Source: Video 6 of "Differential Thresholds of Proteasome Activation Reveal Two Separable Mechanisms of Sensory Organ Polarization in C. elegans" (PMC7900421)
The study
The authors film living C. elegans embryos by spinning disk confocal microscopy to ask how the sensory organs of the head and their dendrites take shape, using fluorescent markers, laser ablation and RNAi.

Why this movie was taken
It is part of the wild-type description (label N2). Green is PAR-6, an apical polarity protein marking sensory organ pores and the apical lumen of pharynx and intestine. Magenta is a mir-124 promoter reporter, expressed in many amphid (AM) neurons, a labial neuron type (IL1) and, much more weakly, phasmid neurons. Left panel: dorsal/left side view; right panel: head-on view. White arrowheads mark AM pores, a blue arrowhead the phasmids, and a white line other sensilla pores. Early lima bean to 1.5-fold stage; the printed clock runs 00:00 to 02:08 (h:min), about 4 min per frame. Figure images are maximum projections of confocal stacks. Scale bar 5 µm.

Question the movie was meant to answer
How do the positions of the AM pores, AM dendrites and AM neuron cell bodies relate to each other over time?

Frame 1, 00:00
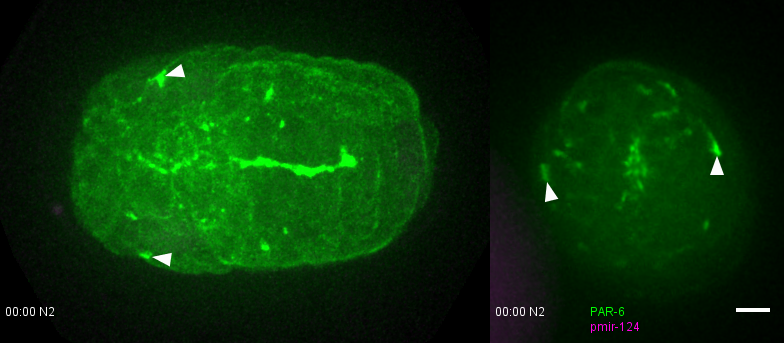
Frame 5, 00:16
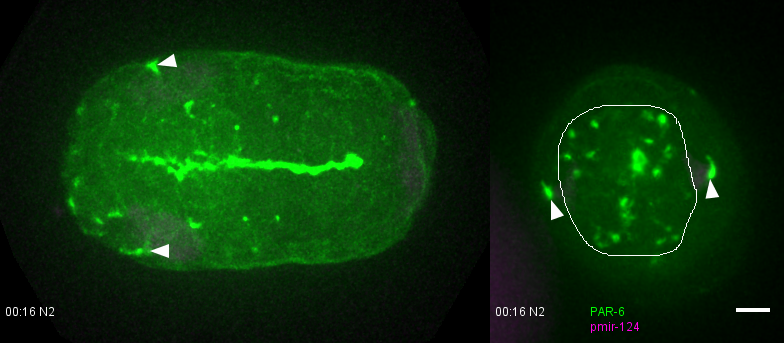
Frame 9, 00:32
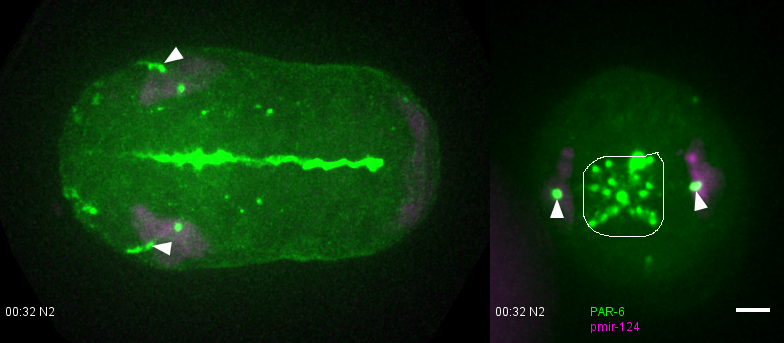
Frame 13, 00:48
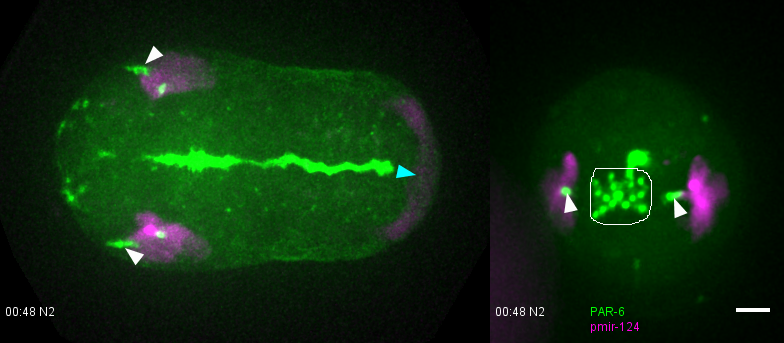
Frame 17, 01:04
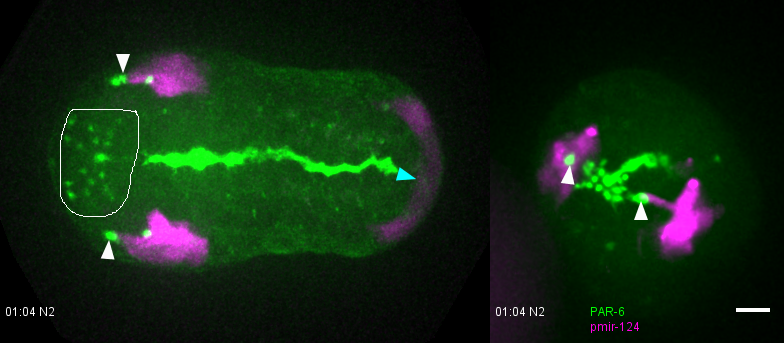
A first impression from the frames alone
The sensilla converge on a second midline focus, not on the pharyngeal focus, and the travel is one-sided. Seen: from about 00:12 to 00:40 two midline PAR-6 foci stay nearly still. One is the larger gut or pharynx signal. The other lies below it and sharpens from a loose streak into a round hub. The puncta gather around this hub. The field edge on the pharyngeal-focus side moves roughly twice as far as the opposite edge, while the two lateral edges move by similar smaller amounts. The amphid pore that starts off level with the hub also shifts toward the hub's level. This corrects the earlier note, which treated the pharyngeal focus as the centre. Inference: the hub may be the future mouth or an arcade-cell apical site that forms apart from the pharyngeal lumen and serves as the gathering point. The larger travel would be on the probably dorsal side, so dorsal head skin may contribute more. A fixed tilt could exaggerate one side, although both foci hold still.

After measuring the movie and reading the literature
Head pores gather at the future mouth
In one filmed worm embryo the small head sensory pores close in on a separate spot below the gut signal, which the authors' own figure labels as arcade (mouth) cells, and pores that start farther away travel farther.

Not testable here: whether the central spot pulls the pores, or whether dorsal skin pushes them. That needs ablation and 3D tracks. One measurement also leans against my simplest reading: relative to the moving hub, the 8 upper pores end at 0.42 of their starting distance and the 4 lower ones at 0.51, with an interval that includes no difference.

At the lima bean stage the sensory pores of the worm's head are scattered over its blunt front. Within half an hour they draw together around the future mouth. The first reader saw that they gather on a smaller spot below the bright gut and pharynx signal, and that the upper pores travel farther.

The pixels bear this out. Two spots are resolved in 8 of 8 frames, 4 to 11, with a nearly dark gap early on. I linked twelve pores by hand; all twelve end closer to the lower spot, nine also to the gut spot. A fitted contraction centre lies at height 118 to 120 from frame 6, far from the gut spot near 80. One window, frames 5 to 8, misses the hub's final position. An automatic fit without links favours the hub over the gut in 6 of 6 frame pairs, and recovers synthetic centres at either place. Over longer steps its best centre sits 6 to 9 pixels from the hub.

The field edge moves 69 pixels above and 34 below. Upper pores start farther away, and distance closed rises with starting distance (r 0.86, partly built in). This explains most of the imbalance without a stronger dorsal pull, but does not exclude one. Part of the amphid levelling looks like embryo roll.

Video 1 is the same embryo and adds nothing. In 2 of 2 other embryos, Videos 3 and 12, a midline spot apart from the pharynx streak is seen; convergence was not fitted there.

The source paper already has the answer. Figure 7A labels such a spot as arcade and the streak as pharynx, and plots distance to mouth. Figure 1A overlays the converging tracks, longest from above. The text says distance follows from where each socket cell lies when it polarizes, and that the arcade pore forms ahead of the pharynx and joins it later. It also finds non-amphid pores not coupled to the epidermal edge. Its model has arcade constriction pulling and head enclosure pushing.

So the observation holds in this embryo, the mouth reading is well supported by the authors' label, and the dorsal skin reading is unproven. Little is left as new.

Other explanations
1) Lower focus = front end of the same lumen seen obliquely: against, near-background gap in frames 4-7 and separate spots in 2 of 2 other embryos; for, they later connect. About 6%. A faint lumen between them cannot be excluded without z-stacks. 2) Dorsal skin contributes more: remaining fraction 0.42 upper v 0.51 lower leans this way but the interval spans 0 and only 4 lower pores were followed; against, the paper finds non-amphid pores ahead of and not coupled to the epidermal edge, and hyp4 moves along from the dorsal side. The needed test, dorsal ablation with 3D tracks, cannot be run here. About 20%. 3) Tilt or roll: roll of 4 degrees gives about 4 px at 60 px radius, too small for 69 v 34 px, but may give about half the amphid levelling; fixed tilt untested. As main cause about 10%. 4) Hub is a sensillum pore: single, midline, ringed by paired pores; under 3%.

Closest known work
PMC7900421 (source, opened) is nearest: same hub, convergence and account of unequal distances; left as new only a fitted centre and an upper/lower comparison in one embryo. PMC7544503 (opened, passages): head neurons involute with the retracting pharynx; the passages read do not describe pores gathering at an arcade focus. PMC6400498 (opened, passages): amphid tips carried by epidermis to the sensory depression; amphid only. PMC6983721 (opened, passages): anterior foci migrate to the tip until six sensilla appear; no hub in the passages read. PMC5509419: could not be opened, not used.

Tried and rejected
Video 1 as a repeat (same embryo). Gut focus as centre (lower score in 6 of 6 frame pairs). Equal fractional approach as a firm result: weakened by the moving-hub calculation. Hub sharpening by second moment: no clear change. Three-frame automatic fit with capped shrinkage: misleading, redone. Fitting Videos 3 and 12: spots listed but not linked.

